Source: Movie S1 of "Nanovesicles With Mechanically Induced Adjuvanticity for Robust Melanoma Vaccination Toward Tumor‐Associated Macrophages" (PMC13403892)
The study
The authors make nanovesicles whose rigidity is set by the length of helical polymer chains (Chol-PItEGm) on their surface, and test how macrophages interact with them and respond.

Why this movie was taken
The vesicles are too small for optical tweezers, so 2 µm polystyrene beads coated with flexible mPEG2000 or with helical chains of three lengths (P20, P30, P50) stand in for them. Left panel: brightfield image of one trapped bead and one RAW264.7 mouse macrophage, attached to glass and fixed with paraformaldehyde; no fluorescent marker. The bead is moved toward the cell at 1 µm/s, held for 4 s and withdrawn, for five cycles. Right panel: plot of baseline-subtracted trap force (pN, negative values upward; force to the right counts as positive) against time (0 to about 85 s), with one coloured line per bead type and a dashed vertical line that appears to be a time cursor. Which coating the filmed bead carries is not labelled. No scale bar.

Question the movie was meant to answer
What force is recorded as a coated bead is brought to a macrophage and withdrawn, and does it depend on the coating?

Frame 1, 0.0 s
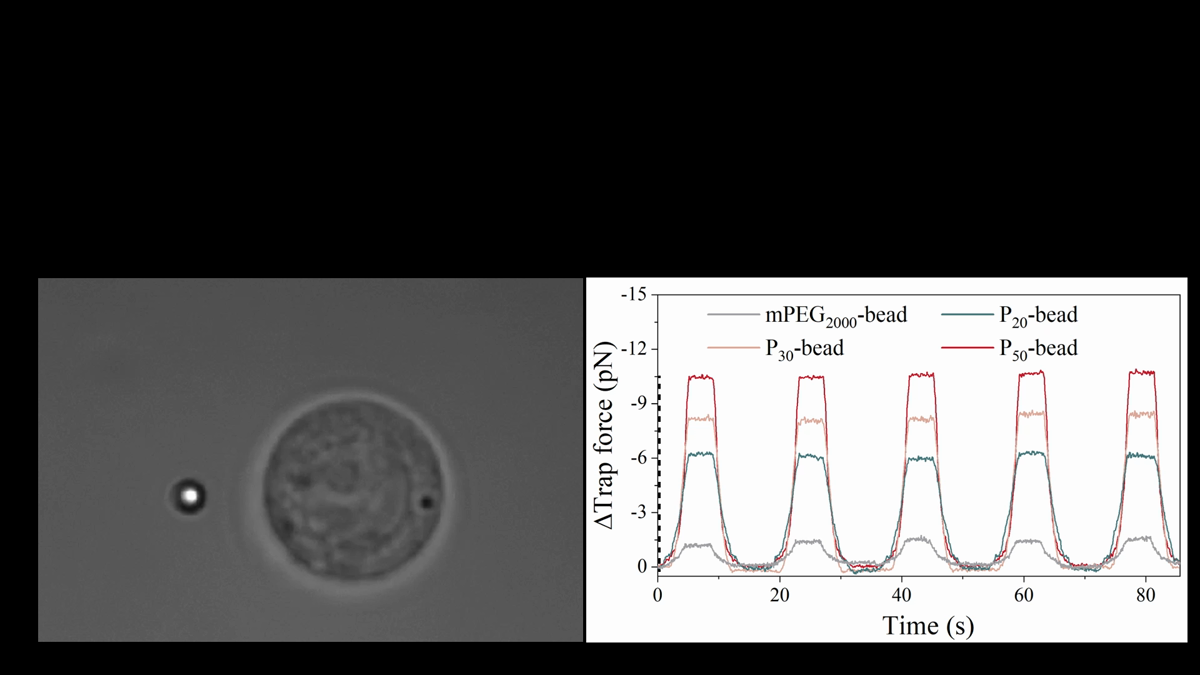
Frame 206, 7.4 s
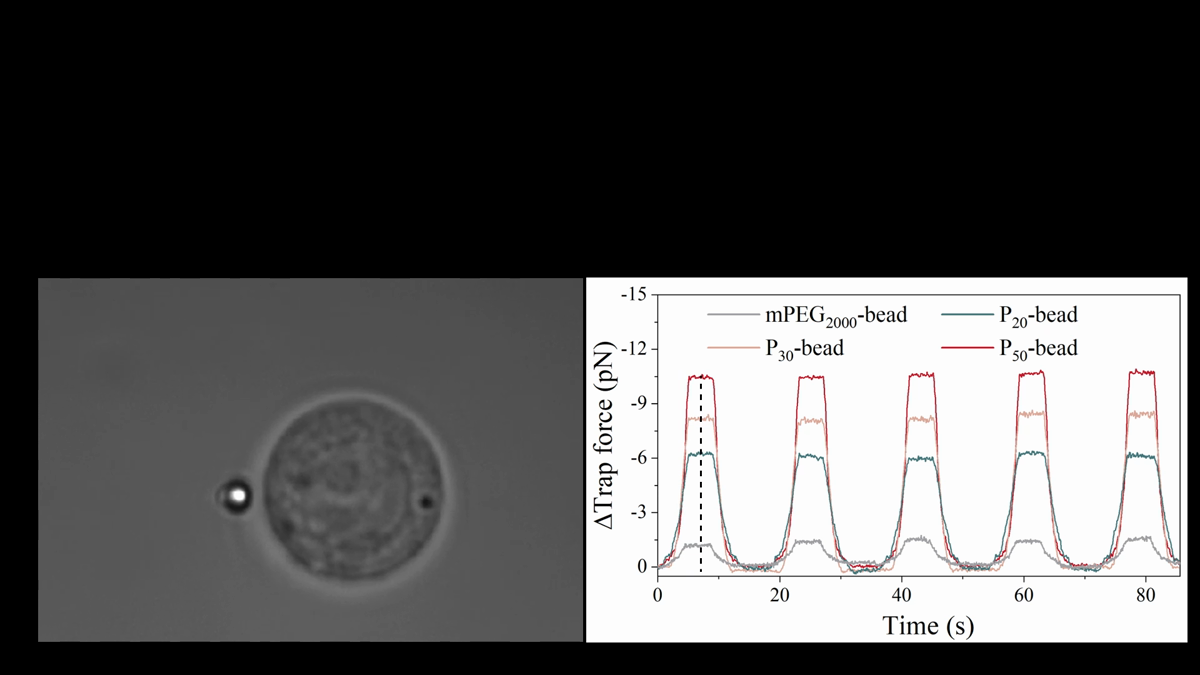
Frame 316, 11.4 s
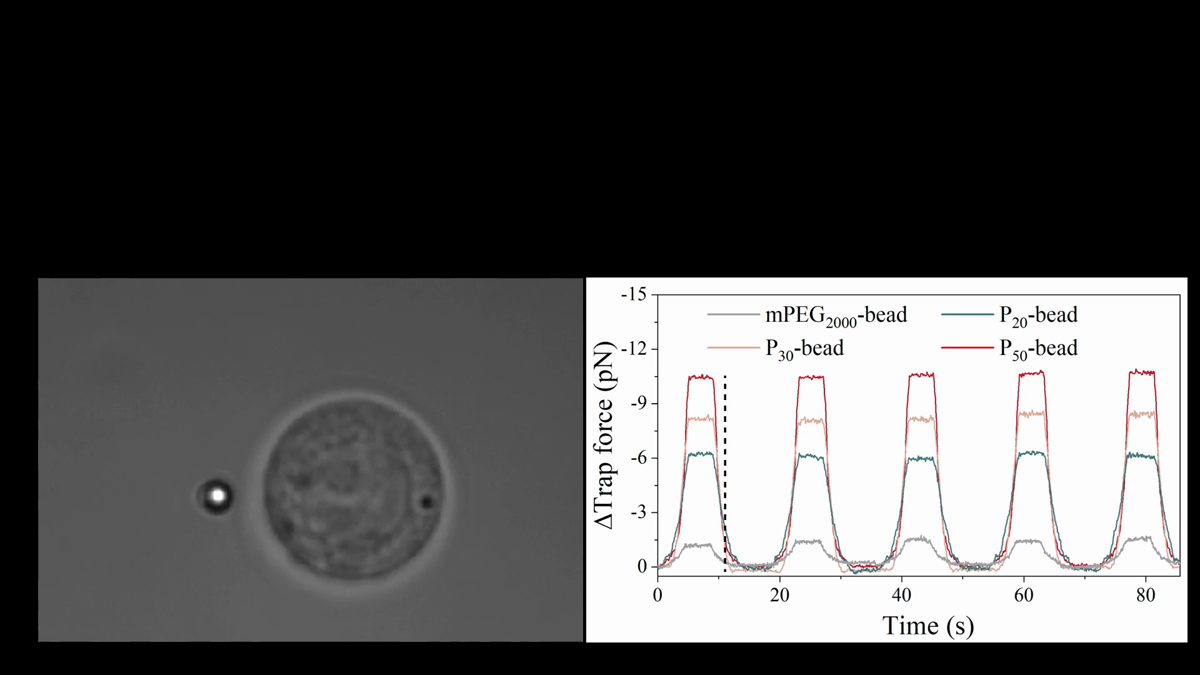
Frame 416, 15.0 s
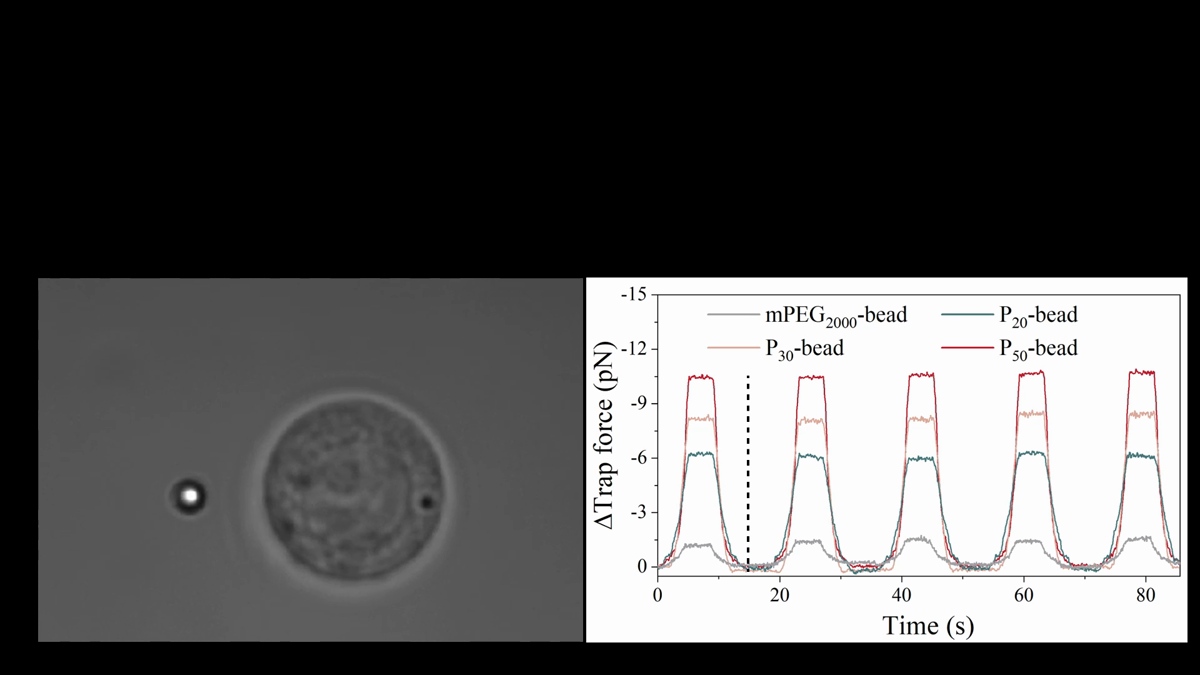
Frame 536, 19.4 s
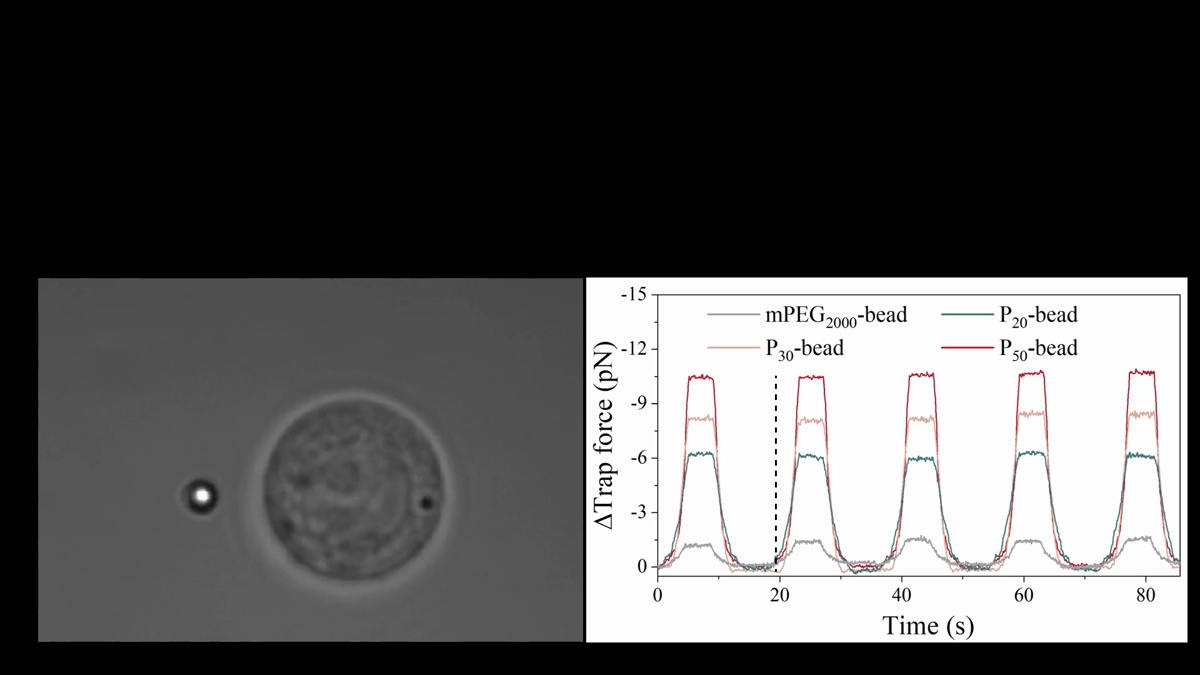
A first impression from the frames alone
The force ranks by coating although the filmed bead is held with a visible gap and the steep rise takes about a micron. Frames: plateaus are about -1.3 (mPEG2000), -6 (P20), -8.2 (P30) and -10.5 pN (P50) in all five cycles, while the filmed bead stops up to about a micron from the optical margin (scale from the 1 µm/s drive). The force persists while the bead is stationary, so viscous drag is excluded. Knowledge: chains of 20-50 repeats and an extended PEG2000 chain are nanometres to roughly ten-odd nanometres long, and electrostatic screening in physiological saline is about a nanometre. Inference: the chains cannot span the distance over which the ranked force grows. Either the coating changes how the bead interacts with a deep, soft pericellular layer, or hold gap, bead height, cell or optics differed between recordings. The first would be a notable biological result; the second would undercut the ranking.

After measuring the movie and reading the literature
Bead force grows over microns, before visible contact
In one published plot the trap force starts growing about two to three microns before the bead stops, farther than its polymer chains could reach, and the order of two of the coatings reverses farther out; the single filmed cell shows no dent, and whether the cause is a soft cell coat, hidden contact or a measuring artefact is untested.

The deciding tests cannot be run: no bare bead, no matched gap or height, no coat removal, and no other movie of this assay. The cause is therefore untested. What follows concerns one filmed bead and cell and one plotted trace per coating.

Seen: the plateaus rank mPEG2000, P20, P30, P50 at about -1.4, -6.2, -8.3 and -10.6 pN in 5 of 5 cycles. The bead stops with its dark ring 1.2-1.7 um from the cell's dark rim, inside the optical halo, so contact is neither shown nor excluded. The rim is not dented by more than about 15 nm in this one cell, though the bead may be one with weak force.

Seen: P50 takes about 1.5 s, nominally 1.5 um, between -2 and -10 pN and retraces it on retreat. The chains are of order 5-16 nm, and a stated 0.2 pN/nm trap pressing on a fixed cell should need about 0.06-0.15 um (estimates). The first reader's point that the chains cannot span the range holds.

Seen: P20 rises before P50 at -2 pN in 5/5 approaches and falls later in 5/5 retreats, yet is behind at -5.5 pN in 4/4 readable approaches and 5/5 retreats. P50 is twice as steep. So the P20-P50 order is reversed further out. This was not shown for mPEG, and P30 and P50 merge.

That result also goes against the simplest artefact: one curve cut off at different stop distances cannot give it. The paper's n=6 means with small spread, and its vesicle binding data in the same order, also speak against chance misplacement. I therefore keep recording geometry plus trap light bent by bead and cell together only at about 50%. The released-bead baseline cannot remove that term, but I have no direct evidence of it. Hidden contact is 25%, a deep soft coat 15%.

The source paper plots the ranking and says force increased until contact, which covers the main observation. It does not, in the passages read, discuss the range, the gap or the crossing. Its figure images could not be opened in three attempts. The nearest independent work, optical-trap indentation of live fibroblasts, found 255 nm at 9.1 pN; longer soft layers are cited for other cells. What remains is a reason to ask for force against calibrated distance, with a bare bead and all coatings on the same cell.

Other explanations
A. Real contact hidden in the halo, with cell- or coating-dependent force (25%). For: the paper says contact occurs; halo hides the surface. Against: expected range about 0.1 um on a fixed cell (estimate); live fibroblasts 255 nm at 9.1 pN, with a smaller 0.76 um bead in the trap (PMC3446885), and 100 Pa would still give well under 0.3 um for 2 um beads; no dent in 1/1 cell, whose coating is unknown, so if it is the mPEG bead (about 1.4 pN) a dent would be below detection.
B. Deep, few-pascal pericellular coat whose compression depends on coating (15%). For: range, reversibility, different curve shapes at equal timing; coats with fitted lengths 0.45 and 2.6 um are cited for other cells (PMC10401571); macrophage glycocalyx varies (PMC11638944). Against: fixed cell, no label or enzyme test; P20 is felt from further out than P50, so not ordered by chain length.
C. Electrostatic, thermal or flow effects (5%). Saline screening is nanometres (knowledge); steady drag is excluded by force at standstill.
D. Plot timing or scale (5%). File and cursor times differ by up to about 1.5 s, but bead holds match plateaus on the cursor axis. A time shift cannot give P20 both an earlier rise and a later fall (5/5). The mPEG trace is slightly out of step (plateau about 4.3-4.6 s, others 4.9-5.1 s in cycle 1).
The sign (force on or by the bead) is not stated; repulsion is likely, not shown.

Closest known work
Nearest: the source PMC13403892 (opened) - same plot, ranking and pre-contact rise. Left as new: only the mismatch of range with chain length, and the P20 crossing with twofold different slope, both readable from its own plot.
PMC3446885 (opened, passages): pN optical-trap cell indentation, 255 nm at 9.1 pN, about 100 Pa, little hysteresis. Differs: vertical, live fibroblasts, trap bead 0.76 um, no coatings.
PMC8468094 (opened, passages): lateral bead indentation of red cells with visible dents. Differs: true contact seen.
PMC10401571 (opened, passages): AFM brush model, inner layer 210-550 nm, cites 0.45 and 2.6 um. Differs: epithelial cells, AFM.
PMC11638944 (opened, passages): macrophage glycocalyx and nanoparticle uptake, no force.
PMC9943889 (not opened, abstract): brush-on-cell indentation model.

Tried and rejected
Stop distance alone as the cause of the P20-P50 difference: rejected, no single shift aligns them. It is not excluded for P30 against P50, whose slopes merge up to about -7 pN. Rim dent: none above about 15 nm in 1 cell. Bead lag behind the trap (10 pN = 52 nm = about 0.5 px): timing scatter is 0.8 px and in one cycle larger, so not testable, and the filmed coating cannot be identified. Leftward whole-cell shift 0.25-0.5 px: real in tracking, cause unknown; it rises faster near the bead, so a link to force is not excluded, though it starts when force is near zero. Colour digitisation cannot separate P30 from P50 on slopes, and mPEG picks up blended pixels. Ten searches found no paper on coating-ranked long-range trap force at macrophages; absence in this search is weak evidence.

